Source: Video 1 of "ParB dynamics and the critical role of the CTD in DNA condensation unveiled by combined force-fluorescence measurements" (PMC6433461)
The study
The authors combine lateral magnetic tweezers with TIRF microscopy to control the force on single DNA molecules while imaging fluorescent Bacillus subtilis ParB, a DNA-binding protein of the chromosome partition system, in vitro. They use this to study ParB binding separately from DNA condensation.

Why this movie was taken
It is part of the basic description of the assay. One DNA molecule of about 24 kbp, lacking the specific parS site, is anchored to the coverslip at one end and to a 1 µm magnetic bead at the other. A magnet pulls it sideways at about 1 pN, a force chosen to prevent condensation. ParB labelled with Alexa Fluor 488 (shown in green) is flowed in at 250 µl/min; the DNA itself carries no dye. TIRF lights only a thin layer near the coverslip, and the DNA is slightly tilted. The protein concentration is not given for this movie. Single panel, no scale bar. The printed clock, apparently min:s, runs from 0:0 to 2:29; playback is 5x accelerated.

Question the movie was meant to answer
How does the ParB fluorescence along a stretched DNA molecule behave over time when the labelled protein is injected?

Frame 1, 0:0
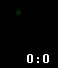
ParB is the DNA-binding part of the *B. subtilis* chromosome partition system. In cells it binds parS sites near the replication origin and spreads onto the surrounding DNA, building a large nucleoprotein complex that helps segregate origins and load SMC condensin. Earlier work showed that ParB dimers recognise parS through a helix-turn-helix in the central domain, while a lysine-rich surface on the C-terminal domain binds DNA of any sequence. Contacts between dimers can bridge distant segments and condense the DNA.

This 24 kbp molecule has no parS, so any ParB that coats it must be binding non-specifically. The roughly 1 pN pull keeps the DNA extended by opposing the bridging that would shorten it, so binding can be followed without condensation. Because only ParB is labelled, the DNA will become visible only as protein accumulates along it.

At the start the tether carries no detectable ParB: the field is dark, with no line of fluorescence that would trace a DNA molecule. The one exception is a faint, compact spot, which could be weak signal from the bead, or a little ParB stuck to the bead or the surface. One frame cannot separate these, and the spot alone is not evidence of binding along the DNA.

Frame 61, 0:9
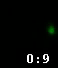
The tether still shows no ParB coat, but its bead end has just been swung to a new position, probably because the injection flow started. The compact spot flickers and nearly vanishes in place at about 0:0–0:1. Then, within roughly a second around 0:2, it sweeps through an intermediate position to one several spot-widths away and stays there. A particle caught part-way is one moving object, so loss of one particle and arrival of another is unlikely, and ParB stuck to the surface is ruled out. Flow drag, perhaps with a change in magnetic pull, acting on a bead at the end of its flexible DNA explains a sweep this large.

The spot is about three times brighter as soon as it has moved, and then flickers around a level without a steady rise to 0:9. The flow has probably pressed the bead deeper into the evanescent field. Gradual ParB adsorption would not brighten it in one step, and neither would measure DNA binding. With no line extending from the spot and the background still dark, labelled ParB has probably barely reached the tether.

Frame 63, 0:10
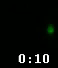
The tether has not visibly changed in this second: no ParB coat has appeared along the DNA, and the bead-end spot keeps its place and roughly its brightness, with differences no larger than its earlier flicker. A spot that holds still fits a bead under steady pull, although a particle fixed to the coverslip would look the same over so short a time.

The missing line does not show that ParB fails to bind DNA lacking parS. The solution around the tether is still dark, so the protein front has probably not arrived in quantity, and sparse or brief binding by single dimers could go undetected here. Delivery through the flow cell, rather than ParB's affinity for DNA, is therefore the likelier limit at this stage.

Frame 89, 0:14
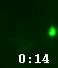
Labelled ParB is now reaching the tether. From about 0:11 the whole field brightens steadily, as expected when fluorescent protein fills the thin illuminated layer above the coverslip. This supports the earlier view that delivery, not affinity, was limiting.

The bead-end spot also brightens, most clearly after 0:13, and by more than the background rise alone would add. ParB is probably adsorbing to the bead or to DNA near its attachment, although the bead moving closer to the coverslip would also raise the signal. The spot drifts by roughly half its width, which favours a bead on a flexible tether, adjusting to flow or magnetic pull, over a particle fixed to the glass.

Very faint patches appear away from the bead from about 0:13. They could be the first ParB on DNA, but they form no continuous line to the bead, so protein on the surface or uneven background remains possible. A ParB coat along the DNA is not yet established.

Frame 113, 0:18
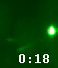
ParB is probably now coating the DNA itself. One of the earlier faint patches sharpens from about 0:15 into a thin, straight streak that keeps its place and direction and brightens to 0:18. A line like this is expected of pulled DNA and unlikely for random surface protein. With no parS on this molecule, the binding would be non-specific, probably through the lysine-rich C-terminal surface.

The streak is brightest at its end farthest from the bead and fades toward it. On a tilted tether, the end anchored to the coverslip lies deepest in the evanescent field, so the fade need not mean sparser ParB near the bead. The streak points only roughly at the spot and no continuous link is visible, so this pairing stays provisional. The second, shorter patch could be another DNA or surface protein.

The background keeps rising as ParB arrives, and the bead-end spot brightens to apparent saturation, consistent with more ParB adsorbing there. Binding therefore follows delivery within seconds, and the streak shows no clear shortening that would suggest condensation.

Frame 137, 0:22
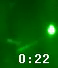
ParB is building up along the stretched DNA: the streak keeps its anchored end and direction while it brightens and can be followed farther toward the bead. The pull has probably not lengthened the DNA. More likely, added ParB has lifted the dimmer, higher part of the tilted molecule above the rising background. The visible line runs about 6° closer to the streaming direction of its neighbour than a straight line from anchor to bead would. That fits a DNA in flow, because drag on the DNA itself adds to the tension at the anchor and should bend that end downstream. The pairing with the bead is therefore likely but not proven while the last stretch remains too faint to trace. No bright focus gathers along the line, so ParB is accumulating without visible condensation.

The second patch has grown into a streak that holds one end fixed while its other part changes angle and brightness between moments. This is probably a DNA anchored at one end with a loose end moving in the flow, and not static protein on the glass. The comparison suggests that magnetic pull suppresses such fluctuations in the beaded tether. Supply is still increasing, so binding is not yet at steady state.

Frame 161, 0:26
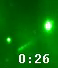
ParB has probably condensed the neighbouring DNA, the one thought to have a free end. Between 0:22 and 0:23 its streak shortens and swings, then collapses onto its fixed end as a compact spot. The spot's total signal reaches at least three times that of the streak and it stays compact. Bridging between bound ParB dimers would draw the DNA together, concentrate its label near the coverslip and hold more ParB. Recoil as flow slackened is unlikely to have started this, because the bead was still almost fully deflected during the collapse. Earlier work also found that flow alone could not prevent ParB condensation (PMC5831119).

The beaded DNA, in the same ParB solution, remains a straight line. At about 0:24 the bead swings briefly toward its pre-flow position and back, probably as the flow stumbles, and the line turns with it. By 0:26 both have turned by a similar, smaller angle about the anchor, while the anchor-to-bead distance barely changes. This matched pivoting greatly strengthens their pairing and argues against condensation of this tether. The contrast suggests that magnetic tension blocks bridging while permitting ParB binding, whereas drag on a loose DNA is too weak to do so.

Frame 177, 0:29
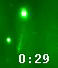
The beaded tether has swung to a new direction, probably because the injection flow stopped or dropped sharply and left the magnet's pull to dominate. Until 0:28 the bead only wobbled. By 0:29 it has moved through roughly 45° about the anchor, and the ParB-coated line has turned with it. The line now points almost straight at the bead and can be faintly followed most of the way there, so the pairing is close to certain. This also suggests that the bead's early jump marked flow starting.

The anchor-to-bead distance falls by only a few percent, far too little for condensation. The DNA stays straight and coated, so about 1 pN probably suffices to hold off ParB bridging without help from drag.

The neighbouring DNA stays compact and in place. It collapsed while the bead was still deflected, apparently by flow, which weakens the simple recoil explanation and favours ParB-driven condensation. The bead spot dims somewhat, perhaps because its height above the coverslip changed.

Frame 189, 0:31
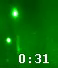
The beaded tether finishes its swing and comes to rest, for the moment, close to the direction it held before the flow began. The bead turns about another 12° around the anchor, nearly all of it within the first half second, and then stays within about 2% of the tether length. The bead was therefore still in transit at 0:29. It sits about 3° past its average direction before the flow. An overdamped bead should not overshoot, so a slight backflow as the injection stopped may be holding it there, although a difference this small is uncertain.

The ParB-coated line pivots with the bead and still points at it, and the anchor-to-bead distance is unchanged within measurement. The DNA therefore stays coated but uncondensed under the magnetic pull. Its brightness changes no more than the flicker, and the background has roughly stopped rising, which fits an end to ParB delivery. The bound ParB shows no obvious loss, but two seconds is too short to judge its stability. The neighbouring DNA stays compact.

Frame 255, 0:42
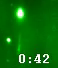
The ParB coat has roughly levelled off on the stretched DNA, which stays uncondensed. The line keeps its anchored end, and its brightness changes only within the flicker over 11 s. Free ParB remains in solution, since the background is also steady, so the plateau probably reflects binding balanced by release. Exchange with fresh protein could also replace bleached dimers, but this movie cannot measure turnover.

The anchor-to-bead distance falls by no more than 1–2%, about the measuring error, so ParB bridging still does not clearly shorten the DNA at about 1 pN. The neighbouring DNA remains compact, showing no sign of reopening.

The bead drifts a little farther past its pre-flow direction until just after 0:31 and returns by about 0:34, fitting a short backflow that fades. From then on it jitters from side to side and the coated line pivots with it. The deflection at 0:42 is one extreme of this jitter, not a sustained turn. Successive positions a third of a second apart are nearly independent, as expected of thermal motion. The spread, with a standard deviation of about 3–4% of the tether length, is slightly more than 1 pN would allow and would fit a pull nearer 0.5 pN. The bead spot flickers and ends brighter, perhaps through height changes or further ParB adsorption.

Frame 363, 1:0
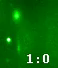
The ParB-coated tether has begun to shorten slowly. The anchor-to-bead distance is nearly steady until about 0:47 and then falls by about 5% by 1:0. Over the same time the bead grows brighter on average and the far half of the line becomes somewhat easier to see, so the bead is probably no higher above the coverslip than before. A steeper tilt would dim both, so foreshortening is an unlikely cause. ParB bridging that reels in a little DNA is a reasonable guess. The line gathers no bright focus, but that does not exclude it, because ParB has been seen to condense a tether evenly along its length (PMC5831119). The sideways jitter has not grown, so a falling magnetic pull is less likely.

At 1:0 the bead dims sharply and the line can be followed only near its anchor. The bead was saturated a third of a second earlier, so this is a momentary excursion. Thermal motion probably lifts the bead and the nearby DNA out of the evanescent field, as described for such tethers (PMC5831119). The condensed neighbour has dimmed by only about a tenth since 0:42 and the background is steady, so the illumination has not changed. Brightness at one moment is therefore a poor guide to ParB occupancy.

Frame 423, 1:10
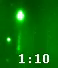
The bead dips back into the evanescent field at once, and its ParB-coated DNA stays coated and slightly shortened. The bead regains saturation a third of a second after its dim moment at 1:0, and the line can again be followed beyond its anchored end. So fast and joint a recovery rules out ParB release as the main cause of that dimming. The bead keeps flickering in this way up to 1:10, as expected of thermal height changes.

The anchor-to-bead distance does not return to its earlier value. It falls by another 1–2%, more slowly than before 1:0. A loss that persists while the bead is brightly lit is not foreshortening by tilt. Slow ParB bridging remains a reasonable cause, though a bead catching on the surface could also contribute.

The anchored half of the line is slightly brighter than around 1:0, with no compact focus, which could mean a little more ParB per length or DNA lying closer to the coverslip. The bead's sideways jitter continues with no lasting direction. The neighbouring DNA stays compact but loses roughly a tenth of its signal while the background is steady, so bleaching or slow loss of its ParB is probably outpacing replacement.

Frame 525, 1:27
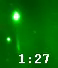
The ParB-coated DNA keeps shortening slowly while it stays straight. Averaged over the jitter, the anchor-to-bead distance falls by a further 2–3%, and no lasting recovery follows any of the brief dips. Progressive, partial ParB bridging therefore remains a reasonable reading. Earlier magnetic-tweezers work put the condensation force near 1 pN at 1 µM ParB dimer (PMC4333373), so a pull of this size may only just hold it off. The concentration here is not given, and intermittent sticking of the bead could produce the same creep.

The bead jitters from side to side by a few percent of the tether length, and the line turns with it. Its positions a third of a second apart are only weakly related, so this is mostly thermal motion. The amplitude has not grown as the DNA shortened, which argues against a weakening pull.

The bead dims and recovers from moment to moment, including at about 1:15. The line itself is about a fifth fainter by 1:27 than at 1:10, over both its halves. Bead height alone therefore does not set its brightness: motion of the DNA, modest ParB loss or bleaching could contribute. The brighter anchored end at 1:10 does not grow into a cluster. The neighbour remains compact.

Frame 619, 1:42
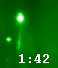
The ParB coat becomes more visible while its DNA shortens further. Through 1:42 the anchored half of the line recovers from its dip, and the half nearer the bead becomes nearly twice as bright, so the DNA can be followed almost to the bead. Lasting ParB loss or bleaching is therefore a poor explanation for the faint line at 1:27. The bead is also brighter on average, so bead and DNA probably now lie closer to the coverslip, with more ParB per length as a possible addition. The line still flickers from moment to moment.

The anchor-to-bead distance falls by another 4–5%, making about 13% since 0:42. A lower bead would lengthen the projected DNA if anything, so tilt does not explain the loss. Slow ParB bridging, or a bead that catches on the surface at successive positions, are the main candidates. No bright compact cluster forms, but condensation spread evenly along the DNA would not need one.

The bead's sideways jitter has no lasting direction and is no larger than before, so the pull has probably not weakened. The neighbouring DNA stays compact and slowly fades.

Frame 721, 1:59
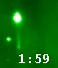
The bead has very probably stuck to the coverslip, or is pressed against it, while its DNA stays coated with ParB. Its sideways jitter stops abruptly at about 1:45: the spread drops more than tenfold, from about 3% of the tether length to below 0.3%, and stays there to 1:59. It halts near the middle of its previous range, so no directed pivot is needed to explain the position. Its saturated spot stays large and stops flickering, as expected of a bead held close to the glass. A quiet spell by chance is implausible for thermal motion that changed position several times a second.

The slow shortening of the tether stops around the same time, after which the anchor-to-bead distance is constant. With the bead held, that distance no longer tests whether tension resists ParB bridging. Surface contact building up beforehand may also have contributed to the earlier shortening.

The ParB-coated line still flickers, bright almost to the bead at 1:48 and patchier by 1:59. With the bead still, bead height cannot explain this; motion of the DNA between its ends is likelier, with ParB exchange possible. The patches do not yet amount to lasting clusters, and the neighbour stays compact.

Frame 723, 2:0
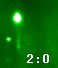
The tethered DNA has not visibly changed in this second: its ParB coat persists and the molecule stays straight and extended. The beaded patches seen along the line at 1:59 blend into a smoother streak by 2:0, still brightest toward the anchor. Patches that fade this quickly are more likely flicker, from DNA motion, ParB exchange or image noise and compression, than stable ParB clusters, which supports the earlier caution about them.

The bead keeps its position and saturated brightness, extending its quiet spell by a second. That fits a bead stuck or pressed against the coverslip but does not prove it, so the constant anchor-to-bead distance remains weak evidence that tension alone is holding off bridging. The neighbouring DNA stays compact at its fixed point, with no sign that its probable ParB-driven condensation is reversing.

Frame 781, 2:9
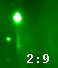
The stretched DNA keeps its ParB coat without visible net gain or loss over these 9 s. Brighter stretches along its anchored half shift and fade between moments: one sits slightly bead-ward of the anchor at 2:5, the line thins at 2:6, and it is brighter near the anchor again by 2:9. A stable cluster of bridged ParB should stay put or grow, so these are more likely DNA motion within the evanescent field, ParB exchange or noise. The steady background shows that free ParB is still available to replace dimers that leave or bleach.

The bead stays saturated and shows no measurable sideways movement, stretching its quiet spell to about 24 s. After its earlier wandering, chance is now a poor explanation, so sticking to the coverslip is more likely. The DNA's constant extension may therefore reflect two fixed ends as much as the 1 pN pull. The neighbouring DNA remains compact.

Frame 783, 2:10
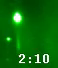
The ParB-coated DNA has not visibly changed in this second: it stays straight, extended and brightest toward its anchor. The small bright patch near the anchor at 2:9 has blended into a smoother streak by 2:10, with no matching gain elsewhere that would show ParB gathering. As with the patches at 1:59, such quick smoothing fits flicker from DNA motion, ParB exchange or image noise better than a stable cluster of bridged dimers.

The bead keeps its position and saturated signal, so it still looks stuck or pressed against the coverslip. The unchanged DNA extension therefore adds little evidence that tension alone prevents bridging. The neighbouring DNA remains a compact spot of unchanged brightness, consistent with lasting condensation, and the steady background indicates that free ParB is still present. Both the coated, extended state and the condensed state thus persist side by side in the same protein solution.

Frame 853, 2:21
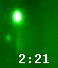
The ParB-coated DNA holds its extended state through 2:19. Brighter stretches still shift along its line, reaching somewhat farther from the anchor by 2:17, but none settles into a lasting cluster of bridged ParB.

The sudden change by 2:21 is probably a loss of focus and not ParB leaving the DNA: the line dims and widens, the condensed neighbour becomes a dim smear, and the bead's halo spreads, all together. ParB release from one molecule would not blur the other two objects, and the nearly unchanged background suggests that illumination and free protein persist. The neighbour's fading is therefore poor evidence that its condensed DNA is reopening.

The bead and the neighbour's spot also shift by a similar small amount in the same direction, so this is no sign of the bead coming free. It still looks stuck to or pressed against the coverslip. ParB occupancy cannot be compared with earlier moments until focus returns.

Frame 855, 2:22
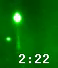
The ParB-coated DNA and its condensed neighbour come through the disturbance apparently unchanged. By 2:22 the tether is again a thin, straight line, brightest toward its anchor and faintly traceable toward the bead. The neighbour is once more a compact, bright spot, and the bead's halo has tightened. Recovery of all three within about a second strongly supports the earlier focus-loss reading. ParB leaving and rebinding on both DNAs at once, while the bead blurred and sharpened in step, would be an unlikely coincidence.

The neighbour's DNA therefore probably never reopened, and its ParB-driven condensation persists. The bead and the neighbour also shift together by a similar amount, as expected if the stage or focus moved, so the bead still looks stuck to or pressed against the coverslip. The tether shows no clear shortening or new ParB cluster, although with the bead held this remains weak evidence that tension alone prevents bridging.

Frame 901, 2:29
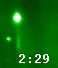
The ParB-coated DNA ends the movie straight, still labelled along its length, and shorter than it was under free magnetic pull. Over these 7 s its bright stretch lengthens and shortens slightly, but no part gathers into a lasting cluster. The steady background shows free ParB still present, so the persisting signal fits binding balanced by release, although bound dimers that rarely leave would look the same here.

The bead has not moved measurably, so it is still very probably stuck to the coverslip. The informative stretch for tension lies before about 1:45, when the bead moved freely. There the DNA escaped collapse but lost about 14% of its anchor-to-bead distance, so the evidence is for strong, not complete, resistance to shortening. The neighbouring DNA stays compact. Its signal is now less than half its peak while the coated line has kept its own, which suggests that ParB in the compact DNA bleaches or leaves faster than it is replaced.

Across the movie, ParB coats DNA lacking parS within seconds of arriving and then persists with fluctuations, without collapsing the stretched molecule.

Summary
ParB coats DNA that lacks parS, so this binding is non-specific, in earlier work attributed mainly to its C-terminal surface (PMC5731820). At 0:0 the tether is undetectable. Flow probably swings the bead aside at about 0:2, ParB fills the solution from about 0:10–0:11, and a straight labelled DNA appears by 0:15–0:18. The anchored half of the coat brightens until roughly 0:31 and then fluctuates around a roughly steady level to 2:29. The half nearer the bead keeps gaining until about 1:42, probably as bead and DNA come closer to the coverslip. The line is brightest near the anchor, as expected when tilted DNA leaves the evanescent field toward the bead. When flow apparently stops near 0:29, the bead swings back close to its 0:0 direction. A neighbouring DNA, probably with a free end, collapses at 0:22–0:23 and stays compact while its signal falls by more than half after about 0:40.

The stretched tether also shortens. From about 0:47 to 1:42 the anchor-to-bead distance falls slowly by about 14%, without lasting recovery. At about 1:45 the bead's thermal jitter stops abruptly, so it has very probably stuck to the coverslip, and the distance is then constant.

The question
ParB fluorescence along the stretched DNA rises within seconds of the protein's arrival, then persists with fluctuations and no lasting cluster. The movie answers this clearly in qualitative terms: no line at 0:0, a growing line at 0:15–0:22, and a line still present at 1:0, 2:0 and 2:29. It answers only partly in quantitative terms. The rise follows protein delivery, so it gives no binding rate. DNA height, momentary bead excursions (as at 1:0), focus (lost briefly at 2:21) and shortening affect brightness, so a steady signal cannot be read as constant occupancy. It also cannot distinguish ParB exchange from stable binding. Collapse is absent, but slow partial condensation is possible.

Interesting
1. The neighbouring DNA collapses at 0:22–0:23, with the bead still almost fully deflected by flow, while the stretched one stays extended. ParB bridging may win where tension is low; earlier work found flow alone too weak to prevent it (PMC5831119). I am confident of the collapse, less so of its cause. Lowering the force on one ParB-coated tether would test this; a bridging-defective ParB should stay extended.

2. The tether loses about 14% of its anchor-to-bead distance over a minute while the bead still moves freely. The bead brightens and its jitter does not grow, so neither a steeper tilt nor a weaker pull fits well. Slow ParB bridging is plausible, because the condensation force is near 1 pN at 1 µM ParB dimer (PMC4333373) and condensation can be uniform without clusters (PMC5831119). The jitter would also fit a pull nearer 0.5 pN. Repeated surface catching of the bead, which finally sticks, is the main rival. I am sure of the shortening and unsure of the cause. Tracking the bead in three dimensions, with and without ParB and against a fixed reference bead, would separate these.

3. The compact neighbour loses more than half its signal while the stretched coat and the background do not. Bleaching with slower ParB renewal inside the condensed DNA could explain this, as could loss of ParB, and some fading could be masked on the stretched DNA as it shortens and nears the coverslip. My confidence in the difference is good, in its cause low. Photobleaching recovery on stretched and condensed DNA side by side would measure exchange in each.

